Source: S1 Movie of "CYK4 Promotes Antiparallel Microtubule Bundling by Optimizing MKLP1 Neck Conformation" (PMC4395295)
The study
The authors examine centralspindlin, a cytokinesis complex of the kinesin-6 MKLP1 (ZEN-4 in C. elegans) and the non-motor subunit CYK4, using high-speed atomic force microscopy (HS-AFM), FRET and in vitro reconstitution with purified proteins.

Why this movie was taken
It is the starting view of the kinesin subunit alone, without CYK-4. The sample is purified full-length C. elegans ZEN-4 tagged at its C-terminus with the fluorescent protein monomeric Azami Green (Z775mAG), on mica in buffer without added salt, which promotes adsorption to the surface. No fluorescence is imaged. Left: height above the mica in an orange scale (brighter is higher). Right: the same images with the authors' domain assignment in pseudocolour: yellow, motor domains; cyan, neck region; magenta, coiled coil and tail; green, C-terminal domain plus mAG. The scanned area is 70 × 70 nm (80 × 80 pixels), one frame every 149 ms; the printed clock runs from 0.15 to 30.24 s. Scale bar 20 nm.

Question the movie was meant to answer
What parts can be distinguished in the ZEN-4 molecule, how are they arranged, and how does each behave over time?

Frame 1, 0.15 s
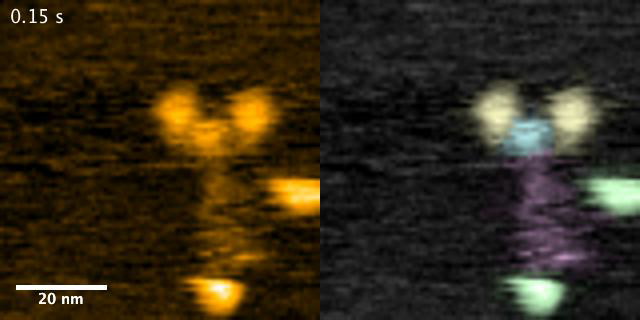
ZEN-4 is a dimeric kinesin-6. In the cell, two ZEN-4 chains join two CYK-4 chains to form centralspindlin, which bundles antiparallel microtubules at the central spindle and helps direct cytokinesis. Each chain starts with a motor domain that binds microtubules and hydrolyses ATP, followed by an unusually long neck where CYK-4 docks, then a dimerizing coiled coil, a tail and a C-terminal globular domain, here fused to mAG. With CYK-4 and microtubules absent, the film asks how the kinesin dimer arranges and moves its parts on its own.

At the start, the dimer lies splayed on the mica. Its two motor domains stand about 16 nm apart, centre to centre, on either side of a compact, lower neck mass, so the heads are not packed against each other. A faint, low strand about 25 nm long leads away from the neck, as expected for a thin coiled coil and tail. The two C-terminal domains with mAG are the tallest parts and lie more than 25 nm apart, one cut off by the scan edge, so the chains must separate before their ends. The ragged tail and abruptly cut C-terminal domains suggest these parts move during a single scan, probably on flexible linkers, whereas the heads look smoothly rounded; later frames must test this.

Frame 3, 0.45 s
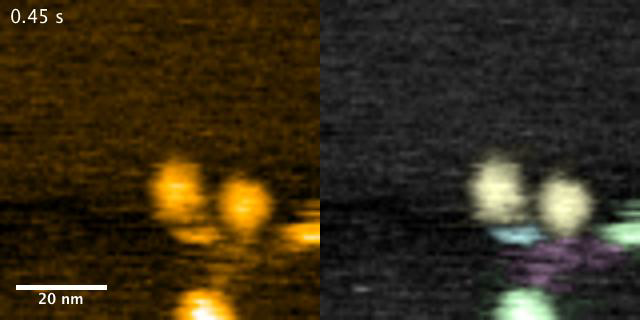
ZEN-4's motor domains and neck keep their arrangement while its C-terminal domains move on their own. One head first shifts about 3 nm tailward, tilting the pair. In the next scan both heads and the neck move tailward together by about 15–17 nm, along the same line, with the heads still about 15 nm apart. Such a shared displacement fits repositioning of the scanned area or sliding of the whole molecule better than a change of shape, and with no microtubule present nothing suggests stepping. The lower C-terminal domain does not follow in register: it advances by roughly 6 nm, though the scan edge now cuts it, and its distance from the heads falls from about 40 to roughly 25 nm. That end has therefore moved toward the heads relative to the rest, as a flexible tail allows, so the coiled coil and tail have probably bent or partly lifted off the mica.

The heads stay rounded, but the neck breaks into streaks, then leaves a small low patch beside one head: its earlier compactness was momentary. The other C-terminal domain moves inward and back to the edge, supporting flexible tethering.

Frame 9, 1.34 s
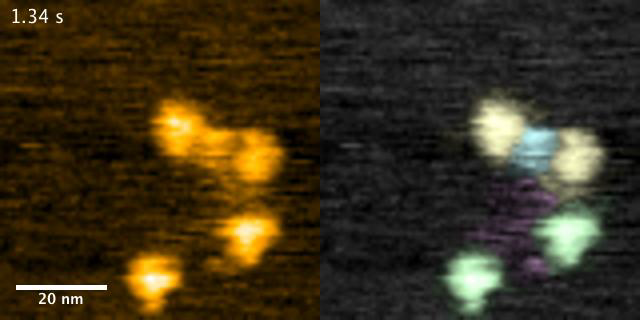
The C-terminal domains, each fused to mAG, roam on flexible tethers while the neck keeps the two motor domains loosely paired. At 0.60 s neither end is assigned: at least one has probably left the scanned area, and the other may lie over one head, which looks wider and about as tall as a C-terminal domain in that scan. Once both are visible, they hop up to about 18 nm between frames, and their separation swings between roughly 40 and 17 nm. One lies against a motor domain at 0.74–0.89 s, but the contact does not last. The heads vary only from about 15 to 18 nm apart. The low, streaky coiled coil and tail probably swing too fast to be traced.

The neck regains a globular mass, shifting from the tail side of the heads to between them, so it is probably a mobile, folded link rather than a rigid spacer.

Between 1.04 and 1.19 s both heads, the neck and one C-terminal domain all move back away from the tail, by about 9–16 nm, while the other C-terminal domain moves mainly sideways. This undoes most of the earlier tailward shift and, like it, fits repositioning of the scanned area or sliding of the whole molecule rather than stepping. The heads do not move equally, about 16 and 10 nm, so the pair also tilts.

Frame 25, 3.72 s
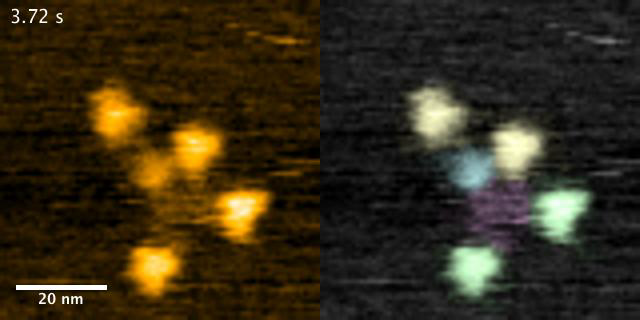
The two halves of ZEN-4 now behave differently: the motor domains stay settled on the mica while the C-terminal domains keep roaming. Through 3.28 s each head shifts only a few nanometres, and the pair remains 18–20 nm apart. One C-terminal domain smears across scan lines at 1.79 s, reaches beyond the nearer head at 2.09 s and lies beside it at 2.53 s, while the separation of the two ends ranges from about 44 to 22 nm. Flexible tail linkers probably allow these swings.

The neck leaves the line between the heads for their tail side, making a Y at 1.79 s. It elongates by 2.98 s and is compact again at 3.72 s. The repeated change suggests internal flexibility, perhaps partial unfolding and refolding, though tip contact could contribute.

Between 3.28 and 3.72 s, heads, neck and one C-terminal domain all shift about 16–17 nm in the same direction with their arrangement largely kept. That fits scan-area repositioning or whole-molecule sliding, not a conformational change.

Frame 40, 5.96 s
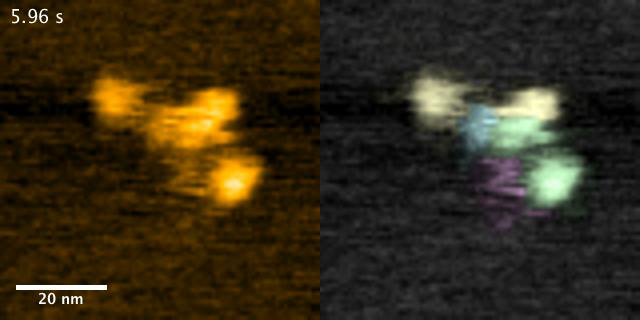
One of ZEN-4's C-terminal domains, with its mAG, has folded back to the motor end, so the flexible tail reaches its own neck and heads. Between 4.02 and 4.47 s it moves about 23 nm to lie against the neck and nearer head, bringing the two C-terminal domains from about 28 to 10 nm apart. It remains there in the views through 5.21 s, shows up on the head's outer side at 5.51 s, and is back against the tailward side of the head or neck from 5.66 to 5.96 s. These contacts outlast the earlier one but keep changing place, favouring weak, tethered encounters, perhaps promoted by low salt, over a fixed docked state. Autoinhibitory tail–head contacts are known in kinesin-1; nothing here tests that.

At 5.51 s the authors leave an extra lump uncoloured; it could be a mobile domain caught twice in one scan or a stray molecule.

The far head stays within about 4 nm, and the pair holds about 16–19 nm spacing through 5.81 s despite the contacts. At 5.96 s the folded-back domain overlaps the nearer head, so that head's outline, and any change in spacing, cannot be read. The neck moves from about 10 nm below the head midpoint at 5.51 s to within about 4–6 nm from 5.66 s, again a mobile link.

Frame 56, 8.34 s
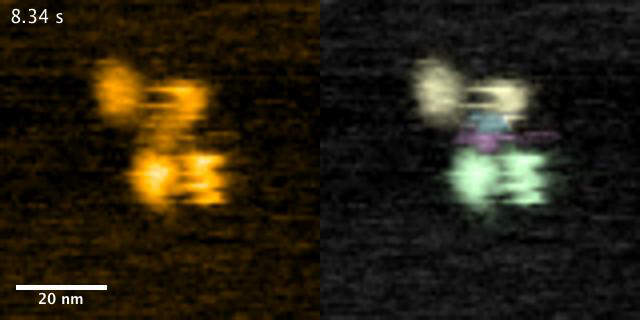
ZEN-4's tail has come away from the motor end, so the fold-back lasted about 2 s at most and was reversible. By 6.41 s the C-terminal domain that lay against the neck sits clear on the tail side; by 6.70 s one C-terminal domain reaches nearly 30 nm from the neck. The C-terminal domains then open and close repeatedly, about 13, 29, 15 and 23 nm apart, ending near 10 nm, side by side. Such non-directional swings fit diffusion on flexible linkers. At 7.60 and 7.90 s faint tail strands seem to diverge toward the two ends, supporting separation of the chains beyond the coiled coil. One end looks round and the other jagged at 8.34 s, so they move independently.

The far head barely moves, while its partner drifts inward, narrowing the pair from about 18 to 14–15 nm. The drift begins after the tail has let go, so contact with the tail does not hold this spacing. The neck is globular at 7.15 s, spreads against the far head at 7.60 s, restores a Y at 7.90 s, then looks thin. It probably acts as a deformable, mobile link.

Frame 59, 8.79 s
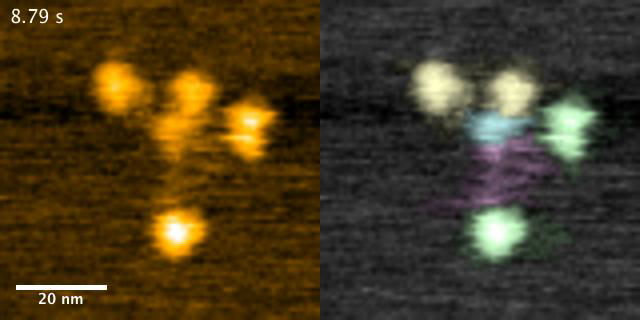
ZEN-4's two C-terminal domains with mAG spread apart again in opposite directions, so neither the side-by-side arrangement nor the earlier fold-back was a stable docked state. Their separation grows over successive scans from about 12 to 16, 19 and 28 nm. One extends until it lies about 23 nm from the neck, while the other swings around beside the nearer motor domain, staying about 15 nm from it rather than folding onto it. The chains are probably independent beyond the coiled coil, since a shared rigid stalk could not send its ends in such different directions. A sideways smear of the lower domain at 8.49 s, gone by 8.64 s, shows that some motion outpaces the scan.

Both motor domains stay rounded and nearly fixed, 16–17 nm apart. The neck recovers from a ragged strip to a compact mass beneath them, restoring the Y again. The coiled coil and tail remain a faint haze, so their exact path cannot be followed.

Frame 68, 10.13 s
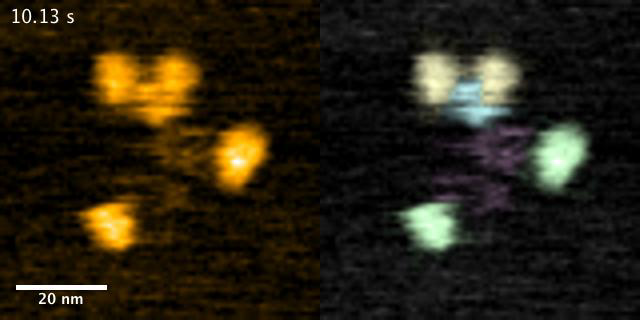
ZEN-4's motor domains, the steadiest part so far, now draw close together, showing that the neck linkage allows large changes in head spacing. The pair stays about 16–17 nm apart until 9.39 s, then narrows to about 15 nm at 9.68 s and 12 nm at 9.98 s, the closest spacing noted, before relaxing slightly to 13 nm. Nearly all the movement belongs to the near head, which turns streaky at 9.39–9.68 s and looks smoother by 10.13 s. It probably loosened from the mica and resettled inward, though the tip may have helped or a moving neck segment may have crossed it. Without a microtubule, nothing suggests a power stroke.

The neck, earlier beneath the near head, ends between the two, bridging them as a low, irregular mass.

The C-terminal domains with mAG keep diffusing, about 21 nm apart at 9.09 s, 44 nm at 9.68 s and 32 nm at 10.13 s. One appears in offset halves at 9.24 and 9.39 s, probably hopping mid-scan. Their spread peaks before the heads are closest, giving no clear sign of coupling between the two ends.

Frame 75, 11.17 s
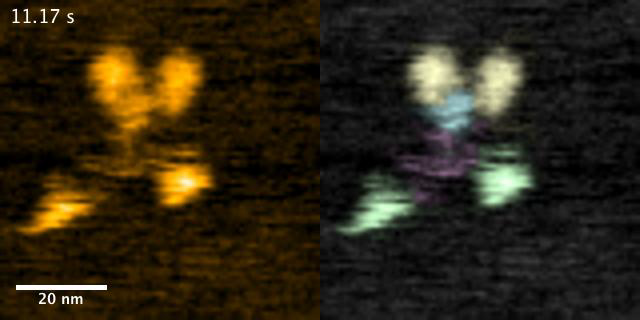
ZEN-4's motor domains keep their close spacing, so the recent narrowing was a lasting change of position. They stay about 11–14 nm apart and barely shift, suggesting that the near head resettled on the mica. The neck remains mobile between them: it lies beneath the near head at 10.28–10.43 s, then between the heads, and by 11.17 s toward the far head. Head spacing and neck position can therefore vary separately.

The C-terminal domains with mAG keep swinging, about 42 nm apart at 10.28 s, 20 nm at 10.58 s, 13 nm at 11.03 s, then 28 nm one scan later as they move to opposite sides. Even their near-contact does not hold, so no lasting attraction is evident. Bright fragments between them at 10.88 s are partly assigned to the tail, but one end lies close to there in the next scan, so a mid-scan hop is also possible.

At 11.17 s a faint stalk below the neck seems to fan toward both ends, again supporting separation of the chains beyond the coiled coil.

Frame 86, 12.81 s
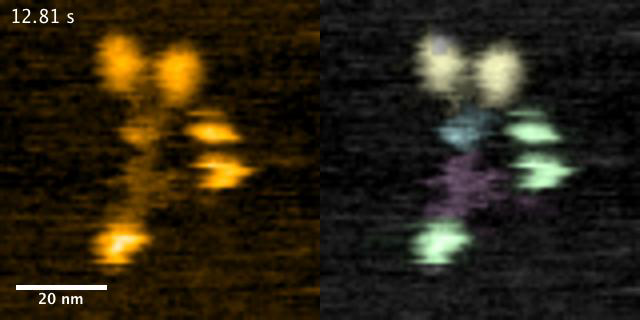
ZEN-4's tail slows enough to be followed in part, while the neck slips away from the motor domains. Around 12.1–12.2 s a low band slants from just below the neck to the lower C-terminal domain; by 12.5 s it points straight away from the neck. The coiled coil and tail therefore swivel about the neck, though the band's breadth probably mixes thin strands with tip broadening and motion.

The C-terminal domains with mAG keep diffusing, about 20 nm apart at 11.77 s, 31 nm at 12.22 s, almost merged at 12.52 s and about 30 nm at 12.81 s. One abuts the near head at 12.22 s but has left by 12.52 s, another weak contact. At 12.81 s it appears as two pieces about 9 nm apart, probably one domain hopping mid-scan.

The heads hold 13 nm spacing, yet the neck's globular mass ends about 14 nm from their midpoint, up from 6 nm, with only faint material between. The head–neck connections are probably extensible; a single scan cannot show whether the neck unfolded.

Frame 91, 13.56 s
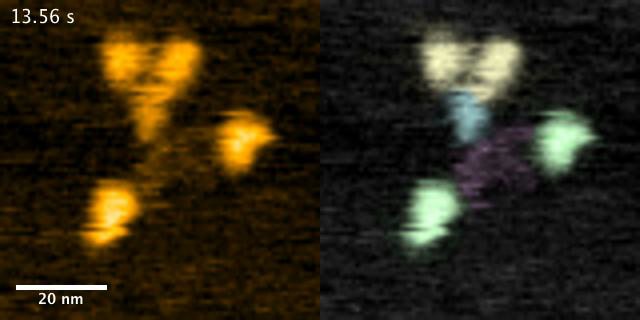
ZEN-4's neck retracts toward the motor domains and reconnects with them, so the separation at 12.81 s was reversible. Its mass lies about 14 nm from the head midpoint at first, then 11, 9 and 7 nm by 13.26 s. By 13.56 s it is back out near 12 nm, but as a continuous taper closing a V with the heads. This favours an extensible, deformable neck over a detached fragment; local unfolding and refolding is possible but unproven. The heads stay about 12–13 nm apart throughout, so the neck rearranges without resetting their spacing.

The C-terminal domains with mAG keep to opposite sides, 26–34 nm apart, still jittering. The one nearer the heads is jagged at 12.96 s, compact at 13.11 s, split again at 13.26 s, then whole, which supports one domain hopping mid-scan. Below the neck, a narrow stalk at 12.96 and 13.26 s alternates with haze spread toward both ends, probably a swivelling coiled coil and two mobile tails.

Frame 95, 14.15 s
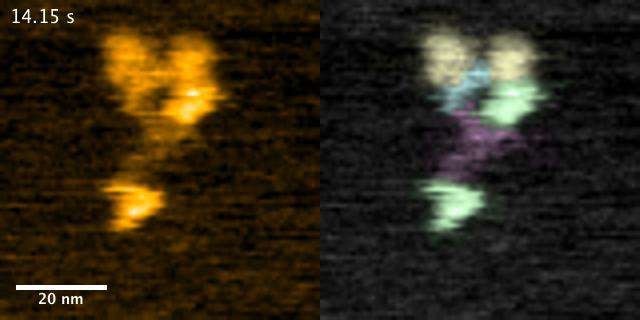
One of ZEN-4's C-terminal domains with mAG folds back onto the motor end again, so its flexible tail repeatedly lets it sample that region. At 13.86 s it leaves a sideways streak reaching toward the near head, probably a mid-scan hop; one scan later it sits about 12 nm inward, rounded and against that head. It remains there at 14.15 s, so contact may slow its motion, but two scans cannot establish binding. The other domain stays on the tail side, jagged and jittering, keeping the ends about 26–30 nm apart: one chain can fold back without the other.

The neck shortens before contact, from about 12 to 7 nm below the head midpoint at 13.71 s. It then lies between the heads, and by 14.15 s forms a slanted strip toward the far head, again a deformable link. The heads hold 12–14 nm spacing, so neither neck shape nor contact visibly resets them.

At 14.15 s a faint band runs from the neck toward the lower C-terminal domain, probably coiled coil and tail.

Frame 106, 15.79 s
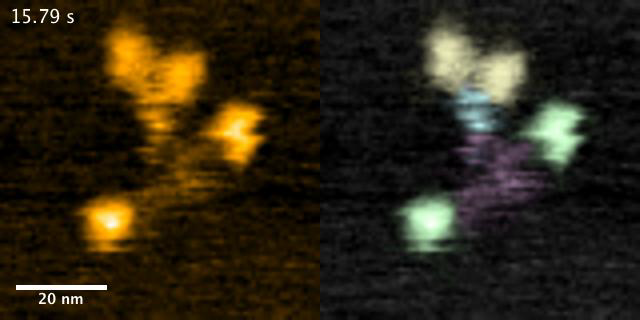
Both of ZEN-4's C-terminal domains with mAG now reach the motor end at once, then both leave, so each tail is long and flexible enough to fold back and neither stays bound. The domain against the near head remains there or just below it in every view through 15.20 s, about 1.2 s of weak association. Meanwhile the other moves in from the tail side, about 12 nm from its partner at 14.75 s, and by 15.05 s lies smeared along the far head's outer flank. One view later it has pulled away. By 15.49 s both ends are on the tail side, and at 15.79 s they lie about 34 nm apart, too interchangeable to say which is which. This favours tethered diffusion with brief surface contacts, probably aided by low salt.

The heads stay 12–16 nm apart through these contacts. The neck lies between or just below them until 15.20 s, then extends tailward into a tapering Y stem about 12 nm away. At 15.79 s the faint tail haze spreads toward both ends, consistent with separate chains.

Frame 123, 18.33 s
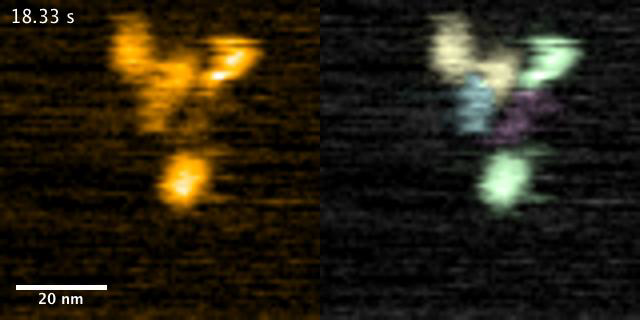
One of ZEN-4's C-terminal domains with mAG folds back again, holds near the motor end for about a second, swings far out and returns, so the contact is repeated rather than maintained. At 16.54 s it lies against the near head's flank; at 16.69 s it sits on the tail side, with a thin streak beside that head suggesting a mid-scan visit. From 16.84 to 17.88 s it is beside that head in every scan but changes place: on the outer flank at 17.13 s, then tucked beside the neck at 17.43 and 17.88 s. By 18.18 s it reaches the scan edge, about 30 nm from the neck, and by 18.33 s it is streaky and back about 13 nm from the head's centre. This favours weak, tethered contacts.

The other end stays on the tail side. It is caught only as a sliver at 17.43 s, probably because it hopped away mid-scan, and moves about 18 nm sideways after 17.88 s.

The heads remain about 10–13 nm apart, while the neck shortens from about 13 to 7 nm below their midpoint, then extends to 10 nm. The faint tail at 18.33 s slants toward the folded-back end, as a flexible chain would. Brighter streaks at 17.88 s, assigned to the tail, could also be a passing C-terminal domain.

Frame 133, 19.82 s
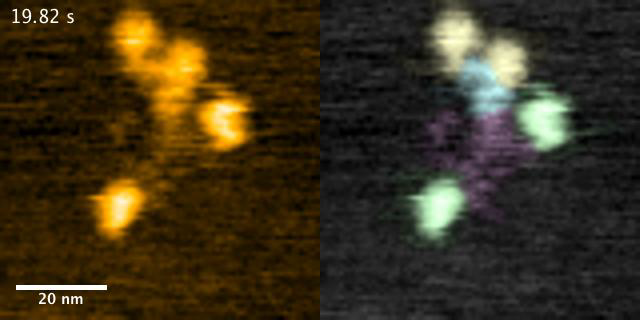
ZEN-4's mobile C-terminal domain, with its mAG, swings beyond the near motor domain, revisits it, and then meets its partner on the tail side before separating again. At 18.47 s it is about 23 nm from the neck and cut by the scan edge. At 18.62 s it is missing, but a faint strand runs from below the neck, past the near head, to that edge. This is probably its tail, leading to a domain just outside the view; if so, one tail can reach past the heads as well as away from them. By 18.77 s the domain is back as two pieces beside the near head and neck, probably one domain hopping mid-scan.

The two ends lie about 12 nm apart at 19.07 s, one rounded and the other streaky, then stack 9–10 nm apart through 19.52 s. By 19.82 s they are 30 nm apart, so even this slower encounter was weak. The tail haze below the neck now spreads toward both ends, again fitting separate flexible chains.

Meanwhile the heads hold about 10–12 nm spacing and the neck shifts only between about 7 and 10 nm below them, unaffected by the excursions of the ends.

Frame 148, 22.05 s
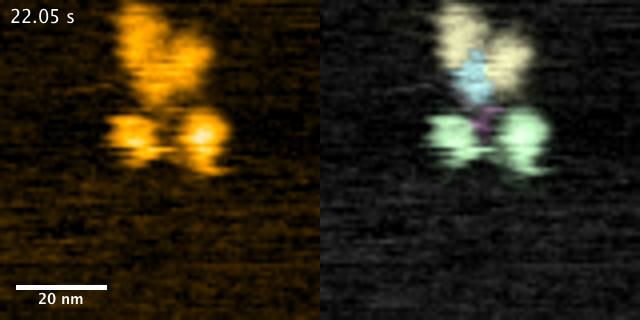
ZEN-4's two C-terminal domains with mAG swing between wide separation and collapse toward the neck, as flexible tethers allow. They lie 37 nm apart at 20.11 s, with one about 27 nm from the neck; at 20.41 s one touches the near motor domain, but one scan later it has left. After 28 and 33 nm at 21.01 and 21.31 s, one moves about 20 nm inward in a single interval to lie just below the neck at 21.60 s, joined to it by a low band, probably tail. This does not hold: at 21.75 s one end visits the near head's outer flank, and at 21.90 s the two are about 34 nm apart again. By 22.05 s they flank the tailward side, about 15 nm apart and each about 15 nm from the neck, with their tails probably crumpled between. The sliver at 20.56 s and the shortened domain at 21.60 s suggest mid-scan hops.

At 21.01 s a faint stalk leaves the neck and seems to fork toward both ends, further support for chains separating beyond the coiled coil.

The neck stretches to about 11 nm below the head midpoint, then shortens to 7–8 nm by 21.60 s, while the heads keep about 11 nm spacing, so the excursions of the ends do not reset it.

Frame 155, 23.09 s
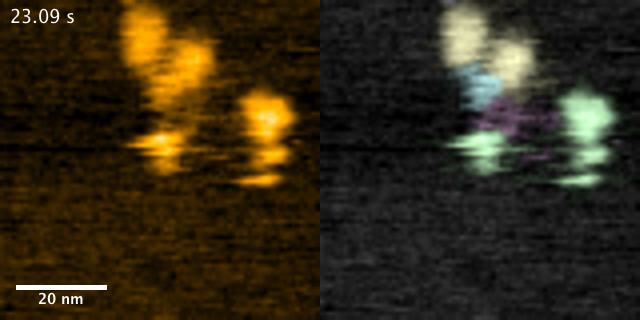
ZEN-4's C-terminal domains with mAG make another brief visit to the motor end, this time ending with both close to the near motor domain before they leave. Between 22.20 and 22.35 s one moves about 15 nm toward that head and lies against its outer, tailward side through 22.50 s, while its partner stays below the neck. At 22.65 s both crowd along the head's outer flank as three tall lumps, probably two domains with one caught twice. At 22.80 s one piece sits on that flank, another about 12 nm tailward, probably a domain hopping away mid-scan, and the partner is back on the tail side. By 22.94 s both are clear of the head. The contact lasts about half a second, shorter than some earlier ones, favouring weak encounters. The ends reach about 23 nm apart at 23.09 s, with the tail haze spread toward both.

The heads keep about 10–12 nm spacing despite the contact. At 22.80 s the thinned neck forms a continuous arc joining both heads around a low gap, probably because each head has its own flexible connection to it.

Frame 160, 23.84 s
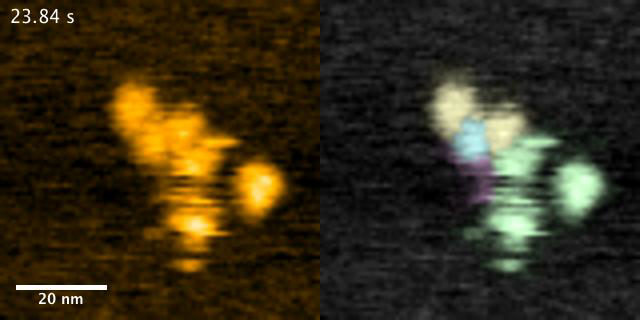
ZEN-4's C-terminal domains with mAG come together, and one makes another short visit to the near motor domain, consistent with slack, independent tails. By 23.24 s the end below the neck has swung about 20 nm to join its partner in one ragged mass, with a faint strand, probably tail, curving to it from the neck. By 23.39 s one end abuts the near head, its partner 10–13 nm away, while the tail haze stays below the neck, so the chain probably loops back. That contact is gone at 23.69 s, when one enlarged, tall domain remains: probably both overlapping, though one could have lifted out of view.

At 23.84 s heads, neck and the rounded end all shift about 15 nm tailward in register, like the earlier jump, so scan repositioning or whole-molecule sliding is likelier than a shape change. The other end appears beside the near head and again 15 nm tailward, probably hopping mid-scan.

The neck shortens from about 11 to 5 nm below the heads, whose 11–12 nm spacing holds.

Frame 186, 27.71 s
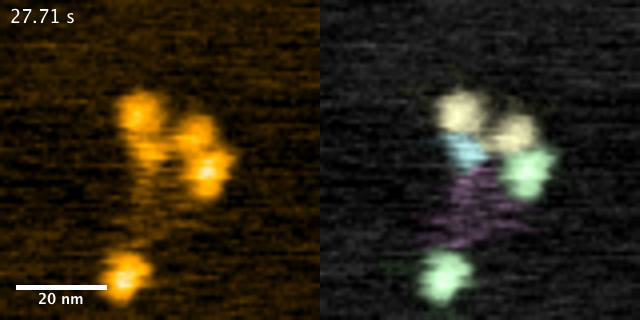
ZEN-4's C-terminal domains with mAG spread wide, gather beside the motor end in a lasting row, then separate, as expected of slack tethers making weak, reversible contacts. They are about 35 nm apart at 23.99–24.14 s, overlap about 20 nm from the neck by 24.43 s, and at 25.18 s one enlarged mass probably holds both, with the low tail curving to it from the neck. From 25.48 to 26.37 s one abuts the near motor domain in every scan, and again at 26.67 s, with its partner usually about 13 nm further out. This is about a second of contact, comparable to the earlier fold-backs. Yet the tail haze runs below the row, so the chains probably loop back rather than follow it. At 26.07 s a third lump as tall as a C-terminal domain, left uncoloured by the authors, sits below the row; it could be one domain caught twice or a passing molecule.

By 26.82 s the contact has gone. At 27.12 s one end is jagged below the far head, the other a slanted streak, probably a domain sliding sideways as successive lines cross it, perhaps pushed by the tip. By 27.71 s one end touches the near head again, while the other lies about 28 nm beyond the neck, the tail haze fanning toward both.

The neck extends to about 11 nm below the head midpoint, then shortens to 7–8 nm; head spacing stays about 10–12 nm.

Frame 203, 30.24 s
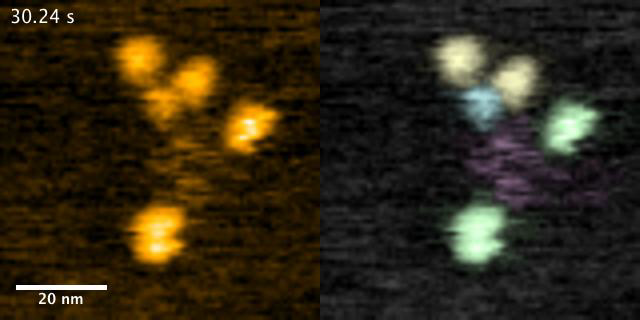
ZEN-4's C-terminal domains with mAG make one more round of reversible contacts while the motor domains and neck keep their Y arrangement. One end lies against the near head in the views through 28.61 s as its partner swings in, cutting their separation from about 30 to 17 nm. At 29.05 s both stand beyond that head's flank, about 10 nm apart. By 29.35 s one touches the head again, while its partner appears as two slivers, probably a mid-scan hop. By 29.80 s both are free and 29 nm apart, with tail haze below the neck.

By 30.24 s heads, neck and both ends have shifted about 13–16 nm away from the tail side nearly in register, opposite to the shift at 23.84 s, so scan repositioning or whole-molecule sliding is likeliest.

Head spacing holds near 11–13 nm and the neck stays about 6–10 nm below. Overall, ZEN-4 alone shows a fairly settled head pair, a deformable neck and two ends diffusing on flexible tails.

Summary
ZEN-4 alone behaves as a dimer with a fairly settled motor end and a loosely tethered far end. Two motor domains adsorb to the mica, joined by a deformable neck; a faint coiled coil and tail lead to two independently moving C-terminal domains with mAG. The head pair stayed about 14–20 nm apart until about 9.8 s, then closed to 11–13 nm by 9.98–10.13 s and held near 10–14 nm. The neck changed between compact mass, strip and taper, slipping to about 14 nm from the head midpoint by 12.81 s and returning by 13.26 s. The C-terminal domains swung from near contact to about 44 nm apart, with temporary fold-backs to the motor end (4.47–5.96, 14.01–15.20, 16.84–17.88, 25.48–26.67 and 27.71–28.61 s, besides briefer touches). These reversible, non-directional movements fit thermal diffusion on flexible linkers, probably modified by mica and tip. Shared shifts of heads and neck near 0.45, 1.19, 3.7, 23.8 and 30.2 s probably reflect repositioning or sliding; between them the head pair moves less than about 4 nm per scan.

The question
The movie answers this partly. Two heads, a globular neck and two C-terminal domains are distinguishable, and their Y arrangement is clearest at 0.15, 13.56, 19.82 and 30.24 s. The heads are rounded and mostly settled, the neck changes shape and position, and the C-terminal domains are most mobile: side by side at 8.34 s, about 30 nm apart at 19.82 s. The coiled coil and tail appear only as low haze or brief strands, so their path and the point where the chains separate remain inferred. In other HS-AFM work disordered chains are only about 0.5 nm high and change shape faster than the imaging rate (PMC9776203), which would explain the haze. Domain identities rest on the authors' colouring, though Z601 (S3 movie), a construct whose name implies it ends before the C-terminal domain, shows heads and neck without two tall roaming ends. One surface-bound molecule without CYK-4 cannot show behaviour in solution.

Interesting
1. The neck mass moves about 8–14 nm from the head midpoint while head spacing barely changes (12.81–13.56 s). It may be a folded unit on extensible links, perhaps left mobile without CYK-4, whose binding to the neck makes the two heads' arrangement less flexible (PMC7876049). The motion is clear; local unfolding is uncertain. Test: add the CYK-4 neck-binding region, crosslink the neck, or use intramolecular FRET in solution.

2. C-terminal domains repeatedly touch the near head or neck, for about 1–1.5 s in the longest cases. This could reflect weak tail–head affinity, possibly autoinhibitory, or merely tethering and low salt. Contact is likely, specific binding doubtful. Test: vary salt, remove mAG or the tail, and measure ATPase activity.

3. Head spacing narrows mainly through the near head at 9.39–9.98 s and stays narrow for 20 s. It may have resettled on mica, or the neck may have changed conformation. In another molecule of the same construct (S2 movie) the spacing swings repeatedly between roughly 7 and 17 nm, so both spacings seen here lie within what the free linkage allows. I favour resettling, with moderate confidence. Test: compare many molecules, tip forces, surfaces and nucleotide states.

